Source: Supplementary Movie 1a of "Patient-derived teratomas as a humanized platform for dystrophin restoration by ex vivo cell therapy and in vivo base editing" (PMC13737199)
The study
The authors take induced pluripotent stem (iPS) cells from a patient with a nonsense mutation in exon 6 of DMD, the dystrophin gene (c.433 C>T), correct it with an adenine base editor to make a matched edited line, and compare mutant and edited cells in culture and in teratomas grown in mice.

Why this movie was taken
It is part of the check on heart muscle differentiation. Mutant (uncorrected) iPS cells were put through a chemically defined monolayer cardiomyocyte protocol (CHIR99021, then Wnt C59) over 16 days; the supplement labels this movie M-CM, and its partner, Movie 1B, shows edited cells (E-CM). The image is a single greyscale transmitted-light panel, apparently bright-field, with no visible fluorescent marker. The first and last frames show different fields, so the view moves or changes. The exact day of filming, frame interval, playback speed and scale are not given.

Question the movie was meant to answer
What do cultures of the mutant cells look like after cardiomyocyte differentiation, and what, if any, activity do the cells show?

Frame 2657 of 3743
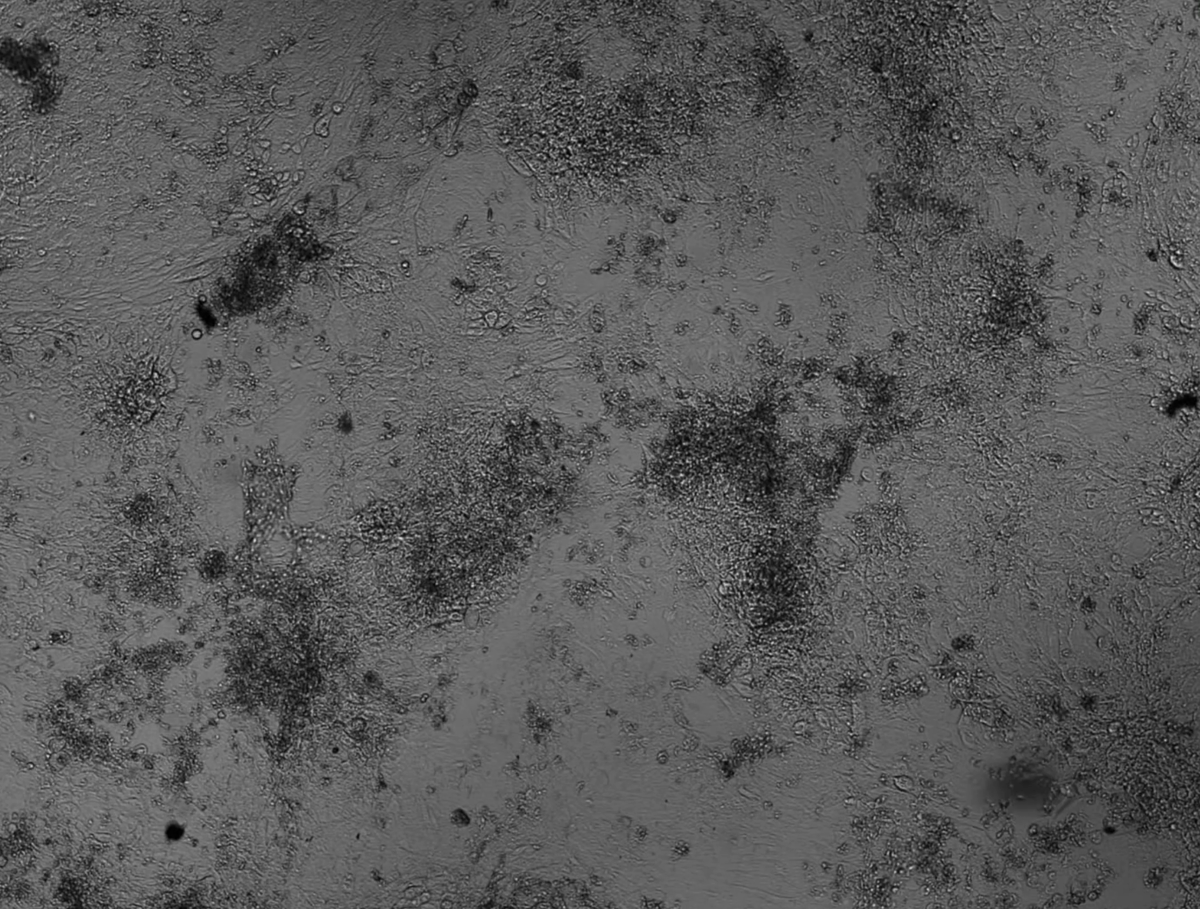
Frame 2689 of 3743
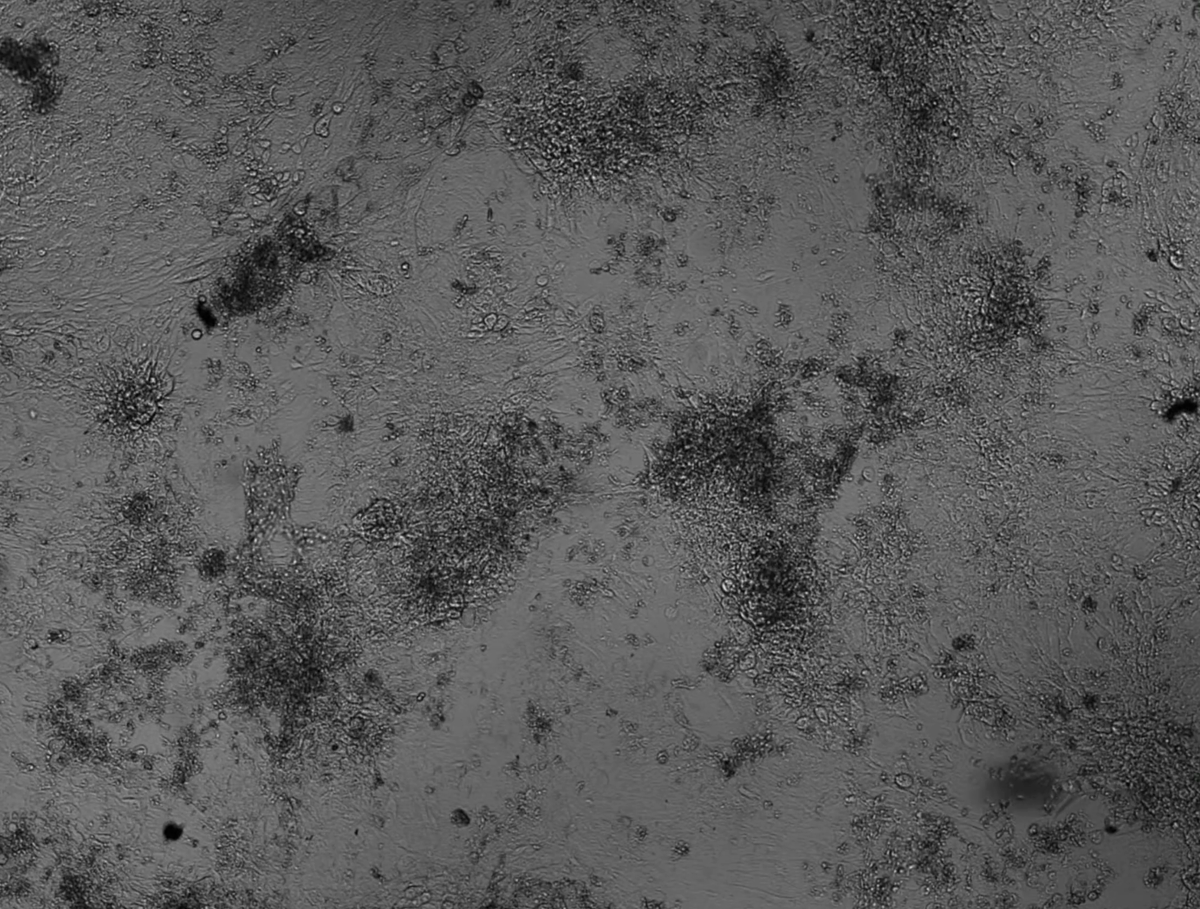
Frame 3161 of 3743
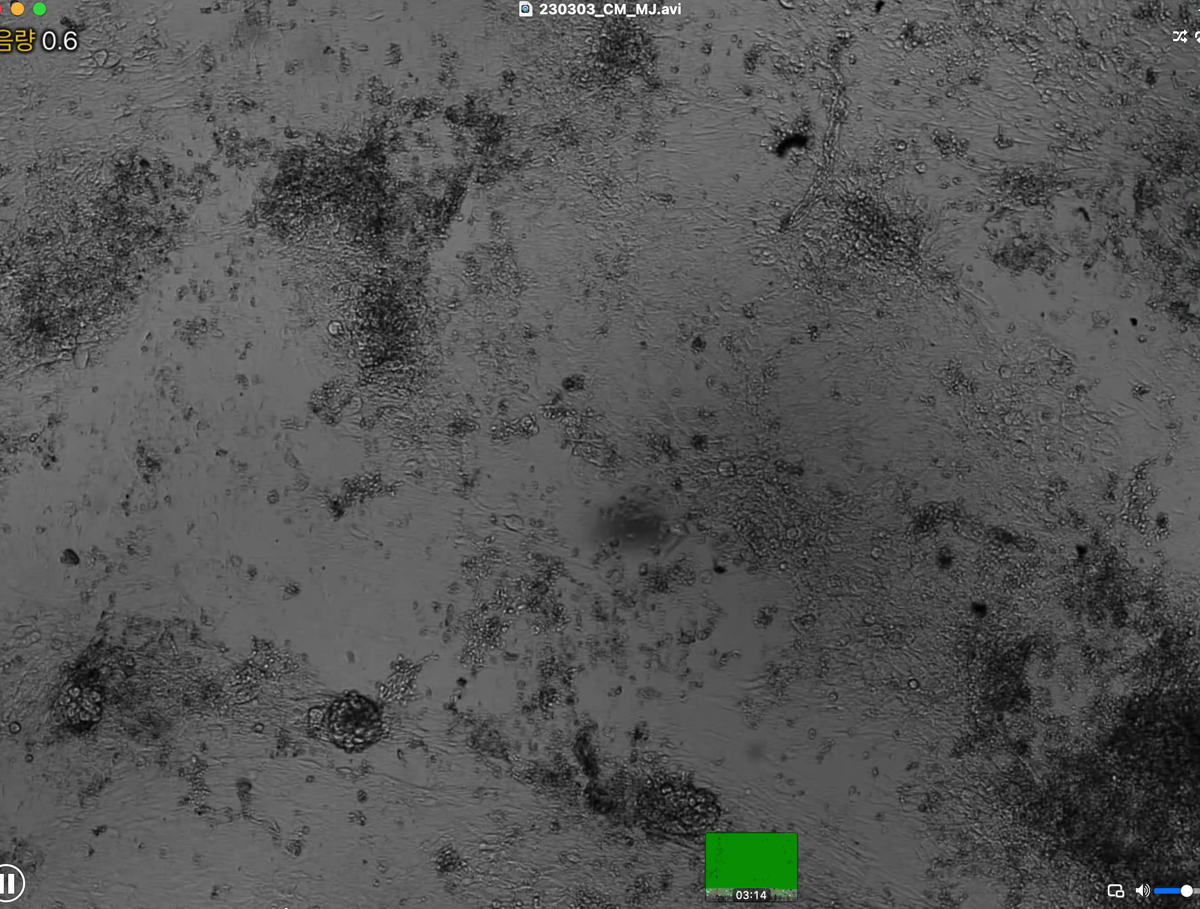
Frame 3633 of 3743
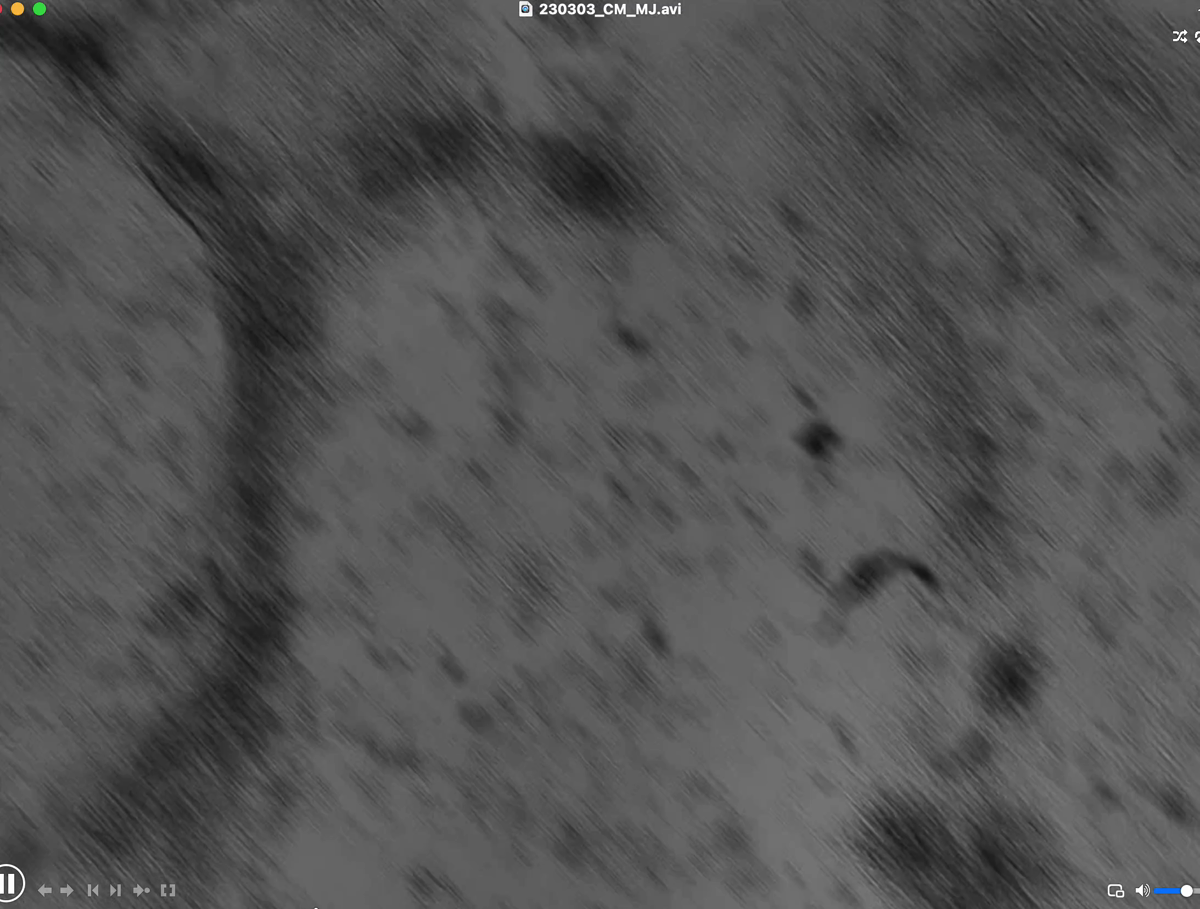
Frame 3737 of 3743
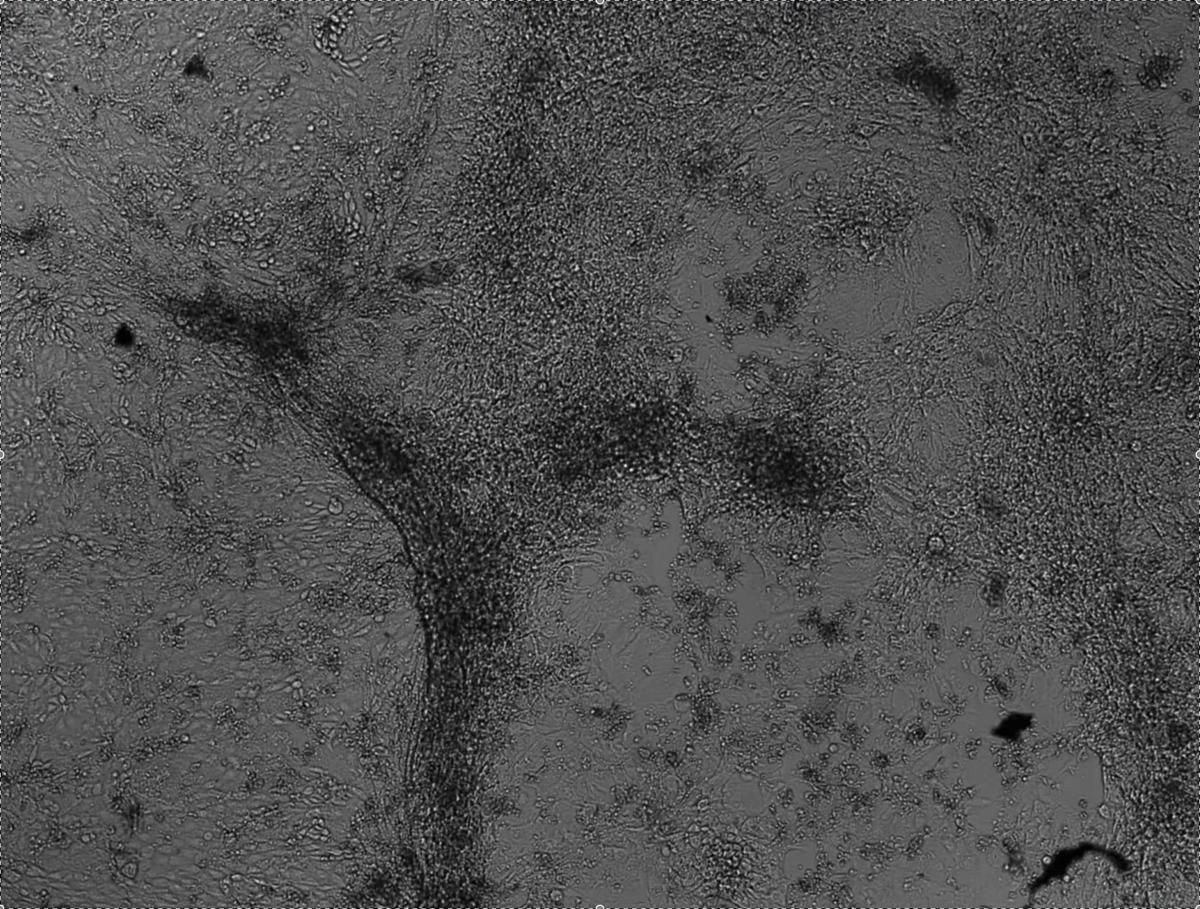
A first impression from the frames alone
The movie is a screen recording of a generic file, and its last field reportedly opens the edited-cell partner movie. From about frame 2989 the frames show a media-player window titled 230303_CM_MJ.avi, a name that gives no clear genotype. The survey returns to the first field, so all of this tissue belongs to one dish. My earlier summary noted that the partner movie labelled as edited cells opens on the same cord, nodes and debris. If so, the mutant and edited movies may be two parts of one source recording, and any comparison of beating between genotypes would be unsupported. The partner's frames are not in front of me now.

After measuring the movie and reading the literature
Mutant and edited heart-cell movies share one dish
The supplementary movies labelled as mutant and gene-edited heart cells were filmed over the same patch of one culture, down to individual cells and debris, so the labels cannot both be right and the pair cannot compare genotypes.

What could not be tested comes first. The genotype of the dish cannot be read from bright-field images, no original files or well records are available, and main Fig. 2a could not be opened.

The paper offers two movies of heart muscle cells made from a Duchenne patient's stem cells: uncorrected (1a) and gene-edited (1b). They should show two cultures. They show one.

Movie 1a ends on a Y-shaped cord of tissue with dark nodes, a lozenge-shaped particle and a crescent of debris. Movie 1b opens on that field, displaced by 78 and 40 pixels (NCC 0.93; 0.965 for frame 1429; second-best peaks about 0.07). At frame 1429, all 204 of 204 small blocks coincide with no residual shift. Similar-looking cultures cannot do this.

I then registered every held view against every other. All 31 of 31 (15 in 1a, 16 in 1b) join into one continuous field. Scores are either at most 0.15 or above 0.6, with none between. Each of the 16 views in 1b matches one of the last three in 1a directly; the other 12 in 1a connect by chain. Moving frames, about 13%, were not tested.

Could only the tail of 1a be misplaced? Part of 1a is a visible media-player window titled 230303_CM_MJ.avi, detected from frame 2927 to 3662 and never in 1b. Views at 3557 and 3599, inside that span, match 1b at 0.90. A splice of the untitled tail therefore does not explain it.

Seen: one dish under two labels. Not shown: how it happened, whether both clips came from one file, or what genotype they carry. Nothing indicates intent.

It matters because the clips look different. In 1a, five of seven beat intervals are about 277-307 frames and two longer; in 1b, eight of eight are about 116-130. Refresh is about eight frames in both, with one slower pan in 1a. A viewer trusting the labels could think gene correction more than doubled the beating rate. The difference lies within one dish, from region, time or playback; I could not separate these.

The paper draws no rate comparison. It uses the movies to illustrate contraction and rests equivalence and dystrophin rescue on PCR and immunoblots, which this finding does not touch. What is lost is movie evidence of contraction in both genotypes. Text and supplement do not mention a shared well.

The problem is a known kind, 'duplication with repositioning' (PMC4941872). This instance was not found in print. The authors could settle it with original files and well records.

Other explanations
(1) Two dishes with similar cords: needs mismatch at cell level; 204 of 204 blocks match at zero residual shift. <1%.
(2) Only the last seconds of 1a were spliced in from the edited-cell file: the title vanishes after 3662, so this needed a test. Views from 3557 and 3599, within the titled span 2927-3662, match 1b at 0.90, and all 15 held 1a views connect. <1%.
(3) Mutant and edited cells side by side or mixed in one well: not described in Methods; the overlapping field is given both labels. Cannot be excluded from bright-field pixels; about 1%.
(4) 1b is a separate session on the same dish: possible, 15-20%; no clock is visible. Unmoved loose debris favours close timing. The consequence is the same.
(5) Compression or decoding artefact: the coloured bars in 1b (frames ~597-660, ~1213-1360) are decoding damage, but matches hold in undamaged frames; excluded.

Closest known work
Nearest, opened: PMC4941872, Bik et al. 2016, 'duplication with repositioning': microscopy panels for different conditions with a shifted region of overlap suggesting the same specimen; 3.8% of 20,621 papers had inappropriate duplications. Same: shifted views of one specimen given as two conditions. New here: only this instance, and that it links two moving surveys; the passages I read concern still images.
PMC8933505, opened: beating rate measured by video in two isogenic healthy/DMD pairs; a genuine comparison with separate lines, which these movies cannot provide.
PMC12505991, abstract only: journal screening for duplicated images.
PMC13737199, opened: source, does not mention the overlap.
No correction or comment on this pair appeared in the searches, which cover only openly licensed PMC.

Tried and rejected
Measurements that failed or went against the reading: Fig. 2a could not be opened. Frame 3410 gave only 0.064-0.074 with the two neighbours tried; the full graph later linked every held view. The 1-3529 link is weaker (0.60; frame 3529 was at a stage stop). Direct tests of early 1a frames against 1b are at background (0.05-0.06), as expected for views that do not overlap; they connect only by chain. 1b shows no title in 504 frames. 1a beats are less regular than I first wrote: 2 of 7 intervals (340, 415) lie outside the main group. One 1a pan gave a refresh interval of 12.8 frames rather than about 8, so playback may not be uniform. Motion blips at 3543 and 3655-3676 might be cord beats at the 1b rate but are mixed with stage movement. The first refresh estimate for 1b was faulty, replaced by a check. SIFT was unavailable. The 03:14 stamp equals the joint length at 30 frames/s (192 s) only approximately; frame rate is unknown and it may be a seek preview, so it is not used.

